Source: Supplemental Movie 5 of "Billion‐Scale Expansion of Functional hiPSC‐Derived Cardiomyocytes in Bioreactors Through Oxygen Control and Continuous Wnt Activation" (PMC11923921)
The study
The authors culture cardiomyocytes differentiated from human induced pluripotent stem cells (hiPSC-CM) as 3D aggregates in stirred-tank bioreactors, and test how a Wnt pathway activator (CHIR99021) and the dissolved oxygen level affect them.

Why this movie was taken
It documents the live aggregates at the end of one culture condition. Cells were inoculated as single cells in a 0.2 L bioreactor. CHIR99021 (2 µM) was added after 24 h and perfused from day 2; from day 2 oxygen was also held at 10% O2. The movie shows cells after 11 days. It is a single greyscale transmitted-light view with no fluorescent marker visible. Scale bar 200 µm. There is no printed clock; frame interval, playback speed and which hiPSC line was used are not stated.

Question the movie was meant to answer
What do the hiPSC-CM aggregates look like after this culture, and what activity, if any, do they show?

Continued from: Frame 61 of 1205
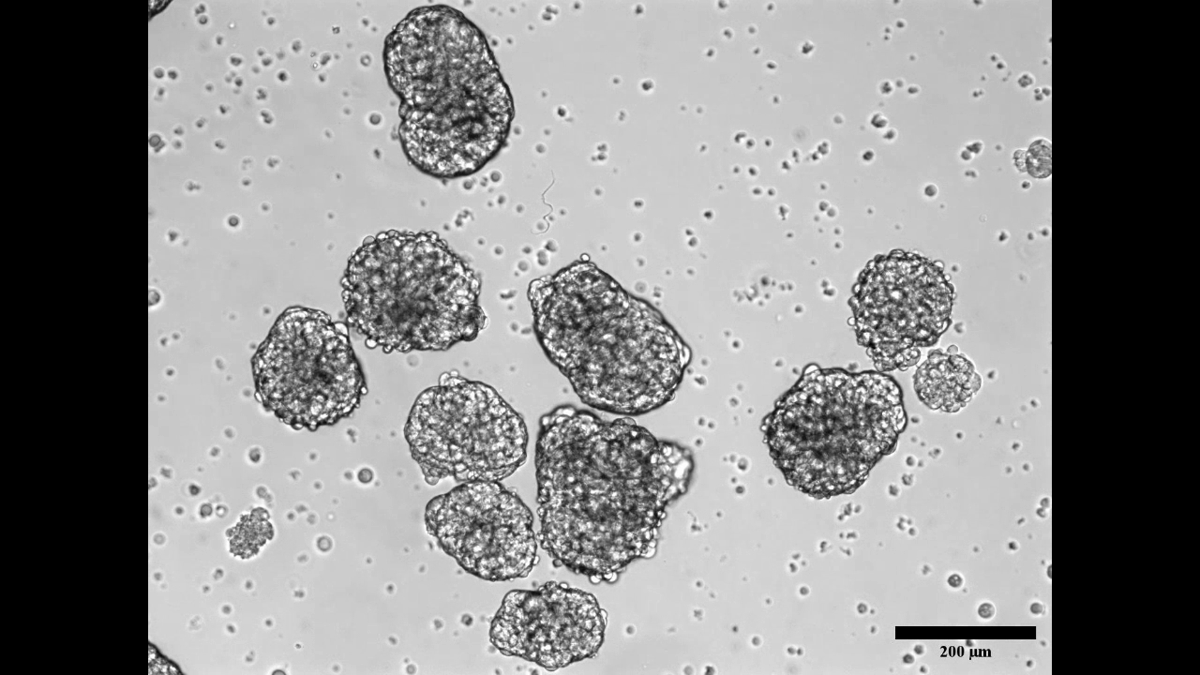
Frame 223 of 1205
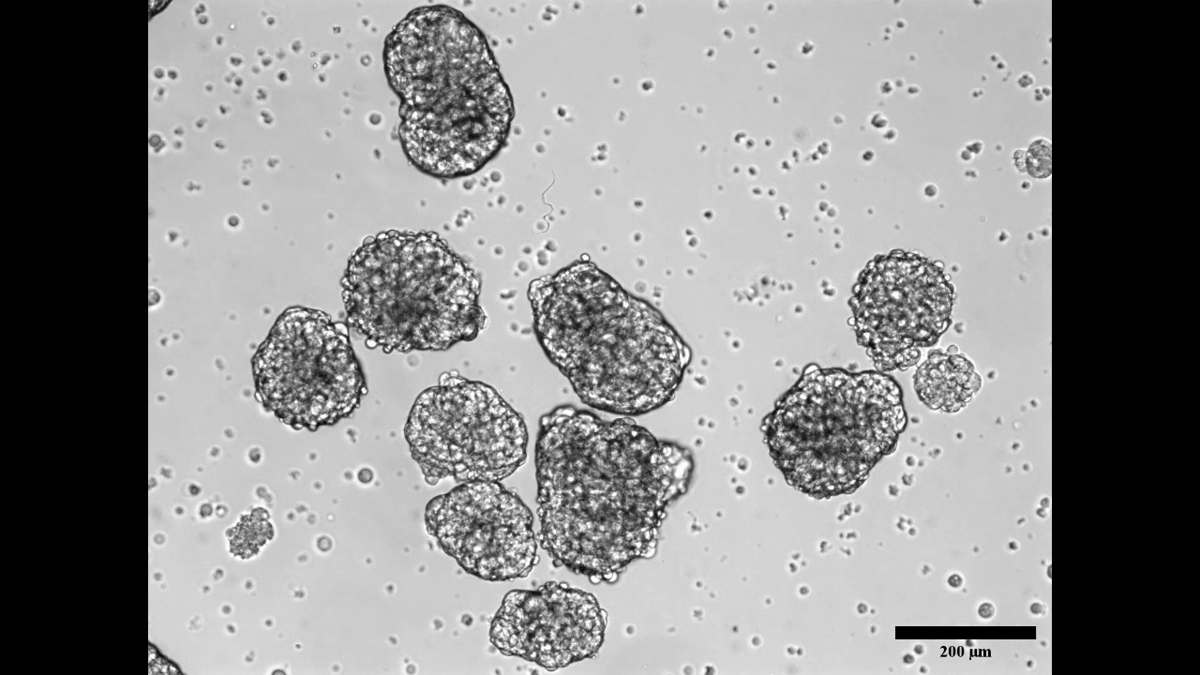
The cardiomyocytes beat: one aggregate of the lighter, touching pair contracts at about frame 79. Its cells are drawn sideways by up to nearly 3 µm near the far edge, the internal texture distorts, and the peak comes within about ten to fifteen frames. Relaxation takes several times longer, as expected when calcium must be cleared before myosin lets go of actin.

Its partner is first only dragged along, by about 0.9 µm with little internal distortion. At about frame 127 the partner contracts by itself and now pulls the first aggregate, which is already relaxing. The two are therefore joined mechanically, but the 48-frame delay is far too long for ordinary gap-junction conduction across them, so each probably follows its own pacemaker.

The large central aggregate gives a much weaker local twitch of about 0.3 µm around frame 85. The waisted aggregate stays still. By frame 223 the pair is back at its resting shape.

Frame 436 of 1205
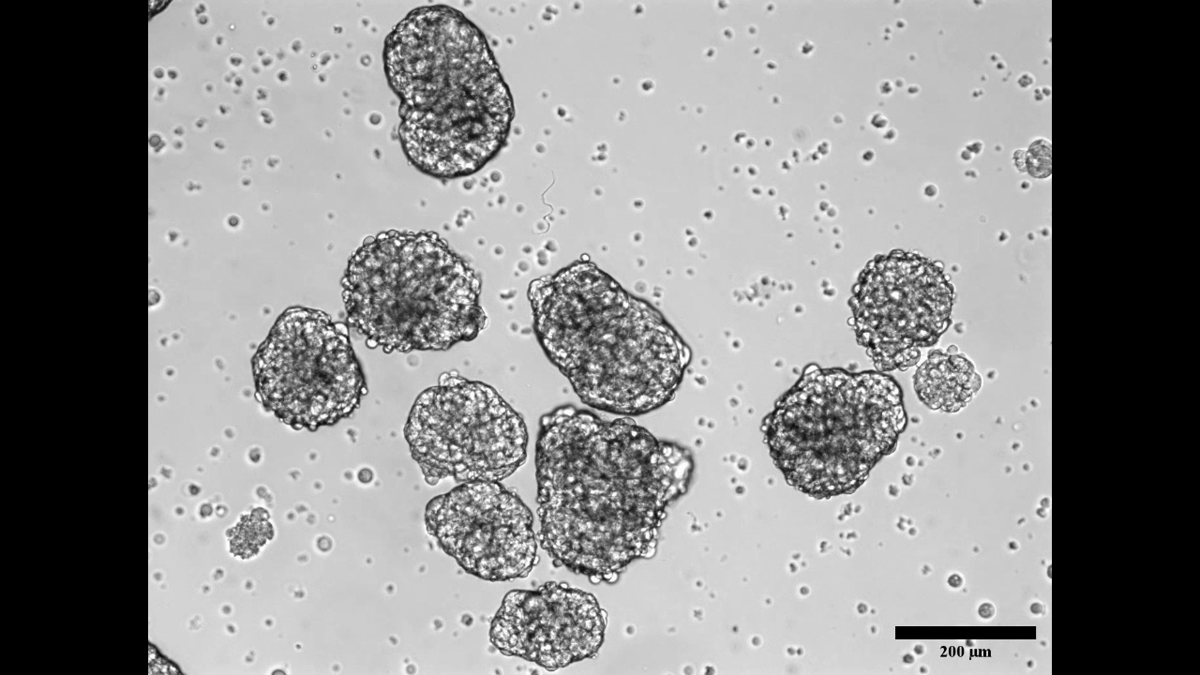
The first of the two lighter aggregates contracts again at about frame 361, about 280 frames after its previous beat. Its texture distorts by the same amount as before and is largely recovered by frame 436, so the beat is reproducible and relaxes without leaving the tissue shorter. The partner is dragged by about 0.9 µm but does not distort as it did in its own contraction, so the impulse has not captured it although the tissues are mechanically joined.

The long rest before this beat fits slow spontaneous pacemaking. If the movie plays in real time at 30 frames per second, the interval is about nine seconds. hiPSC-CMs slow markedly on cooling and stop near 20 °C (PMC10098744), so a cool stage could account for much of this.

The central aggregate twitches weakly around frames 317 and 430, out of step with the pair, as expected of tissues without a common pacemaker.

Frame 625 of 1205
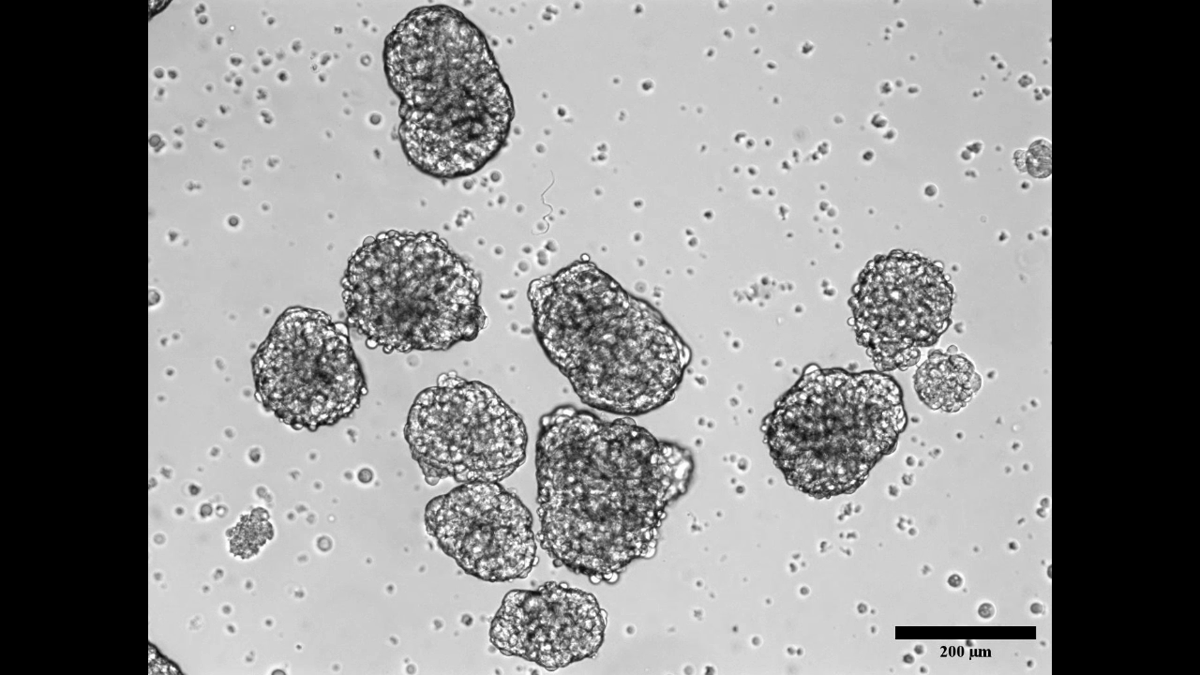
The two lighter aggregates now contract in turn. The partner beats at about frame 469, some 340 frames after its previous beat, and drags its neighbour by about 0.75 µm without distorting it. At about frame 616 the neighbour fires its own beat, 255 frames after its last, and drags the partner in return; at frame 625 this contraction is near its peak.

The exchange separates force from excitation. Each contraction is passed across the contact as a pull, probably through adhesion between surface cells, yet the receiving tissue does not contract with it. Cardiomyocytes in direct contact can synchronise within dozens of minutes as electrical connections form (PMC8313529), so this contact may be recent, or its gap junctions too few.

The central aggregate twitches weakly around frame 618. Because its other twitches fall at different times from the pair's beats, this overlap is probably chance. The waisted aggregate remains still.

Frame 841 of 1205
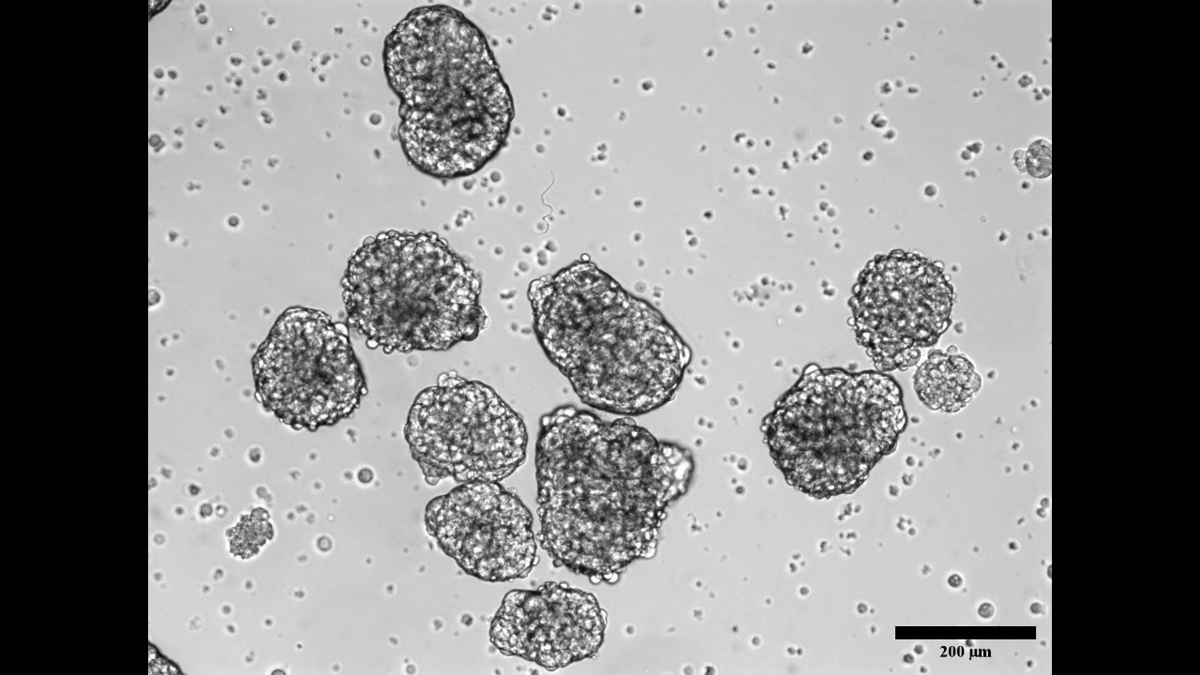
The first lighter aggregate relaxes from its beat by about frame 690, stays at rest, and begins to contract again at about frame 838, some 220 frames after its last beat. Its interval has shortened from about 280 to 255 and now 220 frames, so its pacemaker is slow and somewhat irregular. At frame 841 its internal texture is already distorted and the partner is starting to be pulled.

The central aggregate gives another weak twitch around frame 748, while the lighter pair is quiet. Its twitch therefore does not depend on being tugged by the pair and is probably its own contraction.

Several other aggregates, including the notched one with its flap, waver irregularly by roughly half a micrometre, mostly as whole bodies. That could be passive rocking or force too weak to deform the tissue. No contact broadens, which fits a recording of seconds to minutes rather than hours.

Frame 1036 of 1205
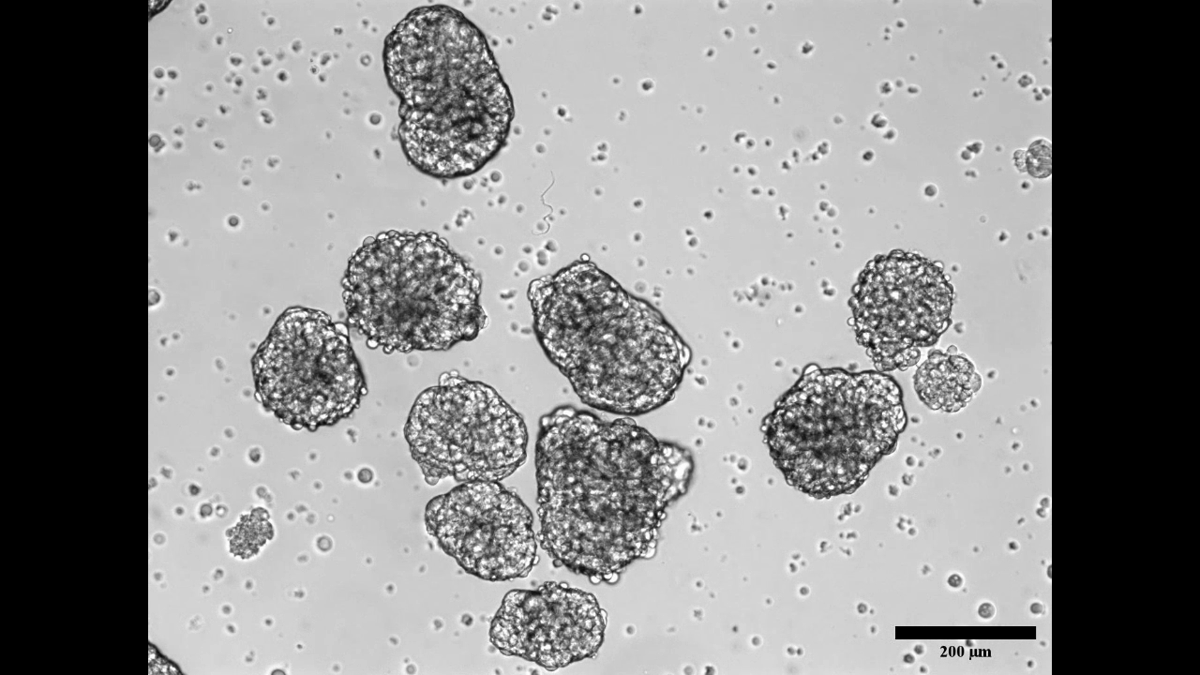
Both lighter aggregates contract almost together, the only time in the movie so far. The beat that had just begun in the first is followed within about ten frames by strong distortion of the partner, and together they reach the largest movement yet before returning to rest by about frame 930. The first may have triggered the second across their contact, electrically or by stretch, or the partner, due after some 370 frames of rest, may have fired by coincidence. Since earlier beats of the first did not directly capture it, conduction across the contact is unreliable at best.

The central aggregate twitches weakly around frames 858 and 985, at its own uneven rhythm. The waisted aggregate and the smaller one below the pair show no beat of their own. Large and smaller tissues are thus both among the quiet ones, so oxygen shortage in thick cores does not by itself explain which aggregates beat.

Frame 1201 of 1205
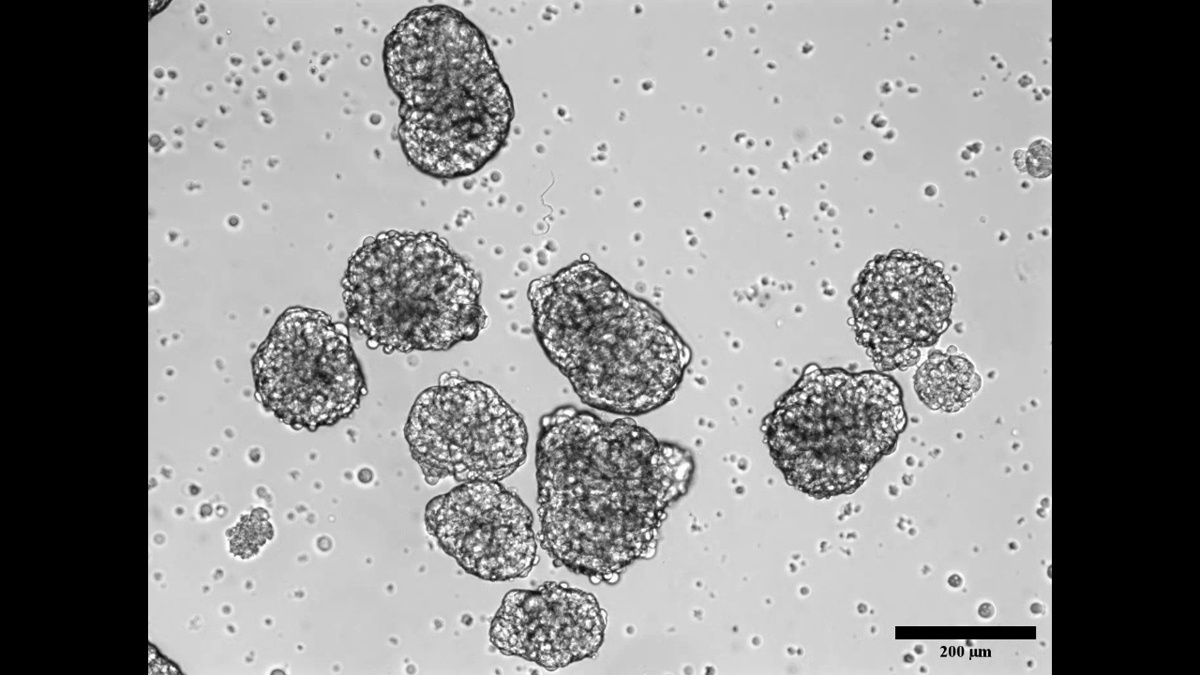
The first lighter aggregate contracts once more at about frame 1078, 240 frames after its last beat, and relaxes by about frame 1150. The partner is again only dragged, so the near-simultaneous beat before this did not start a shared rhythm. The central aggregate twitches weakly around frame 1072, and at frame 1201 all the tissue is at rest.

The living system therefore keeps excitation–contraction coupling in at least some aggregates: they contract quickly, relax more slowly and recover their shape. In one aggregate five beats came 220–280 frames apart, or about seven per minute if the movie plays in real time at 30 frames per second. Other hiPSC-CMs exposed to CHIR99021 also remained contractile although the drug represses sarcomere build-up (PMC11784517). Slow rate, weak force and silence in some aggregates could reflect immaturity, cooling or both, and the movie cannot separate these from the 10% oxygen.

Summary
After 11 days, the cardiomyocytes have assembled from single cells into cohesive 3D aggregates, mostly about 150–270 µm long, with smaller clusters and many loose cells or fragments around them. Cadherin junctions normally hold such tissue together.

At least some aggregates beat spontaneously, slowly and at their own times. After a quiet start (frames 1–76), one of the two lighter, touching aggregates contracts at about frames 79, 361, 616, 838 and 1078. Its partner contracts at about frames 127, 469 and just after 838. Each moves its cells by up to 2–3 µm, shortens quickly and relaxes more slowly to the same resting shape, as expected when calcium triggers myosin and is then cleared. When one contracts alone, the other is dragged by about 0.7–1 µm with little internal distortion. The large central aggregate makes weak local twitches of about 0.3 µm at uneven intervals. The waisted aggregate shows no beat. Several others, including the notched one, waver by roughly half a micrometre, mostly as whole bodies, which could be rocking or very weak contraction. A few loose fragments creep by some micrometres; most stay put.

New pictures arrive only about every 4.3 frames, so the movie holds roughly 280 of them. Real times are not stated; at 30 frames per second it would last about 40 seconds and the faster aggregate would beat about seven times a minute.

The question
The movie answers for both appearance and activity. Frame 1 shows compact, rounded or oval aggregates of mixed size, some smooth-edged and others covered with rounded cells; frame 1201 shows them intact. Activity is spontaneous beating: clear in two aggregates, weak in a third, and not established in the rest. Contractile machinery and pacemaking therefore survive this culture in at least part of the tissue. Companion movies of aggregates from the STB_Agg and 2 L cultures also show separate aggregates contracting at their own times, about 190–240 frames apart in those that beat regularly, so the slow rhythm is not peculiar to this condition. Cooling during filming is a plausible shared cause, since hiPSC-CMs slow on cooling and stop near 20 °C (PMC10098744). Without temperature, real frame interval and an untreated control, no effect of CHIR99021 or oxygen on contraction can be named. Division and viability of the quiet aggregates are not shown.

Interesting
1. The two lighter aggregates pull on each other but usually do not excite each other: their beats are 48 and 108 frames apart on two occasions, nearly together on one, and twice the partner does not answer at all. I am confident in the dragging and the separate rhythms. The reason could be few gap junctions, a recent contact or non-excitable cells at the border. Calcium imaging of the pair with connexin-43 staining, followed over hours, would show whether they become synchronised.

2. The aggregates differ widely in activity, from clear beats to none in the waisted one. The two clear beaters are also the lighter, probably thinner ones, in which motion is easier to see. The difference could be in pacemaking, force, cell maturity or cardiomyocyte content. Electrical pacing at 37 °C with a calcium indicator, then troponin and sarcomere staining of the same aggregates, would separate these.

3. A translucent flap bulges from the large notched aggregate, unlike the dense tissue beside it. It could be loosely attached cells, swollen dying cells, or a fluid-filled or non-cardiomyocyte outgrowth, perhaps favoured by Wnt activation. My confidence in any one is low. Confocal sections with viability dye, troponin and lineage markers, compared with and without CHIR99021, would distinguish them.

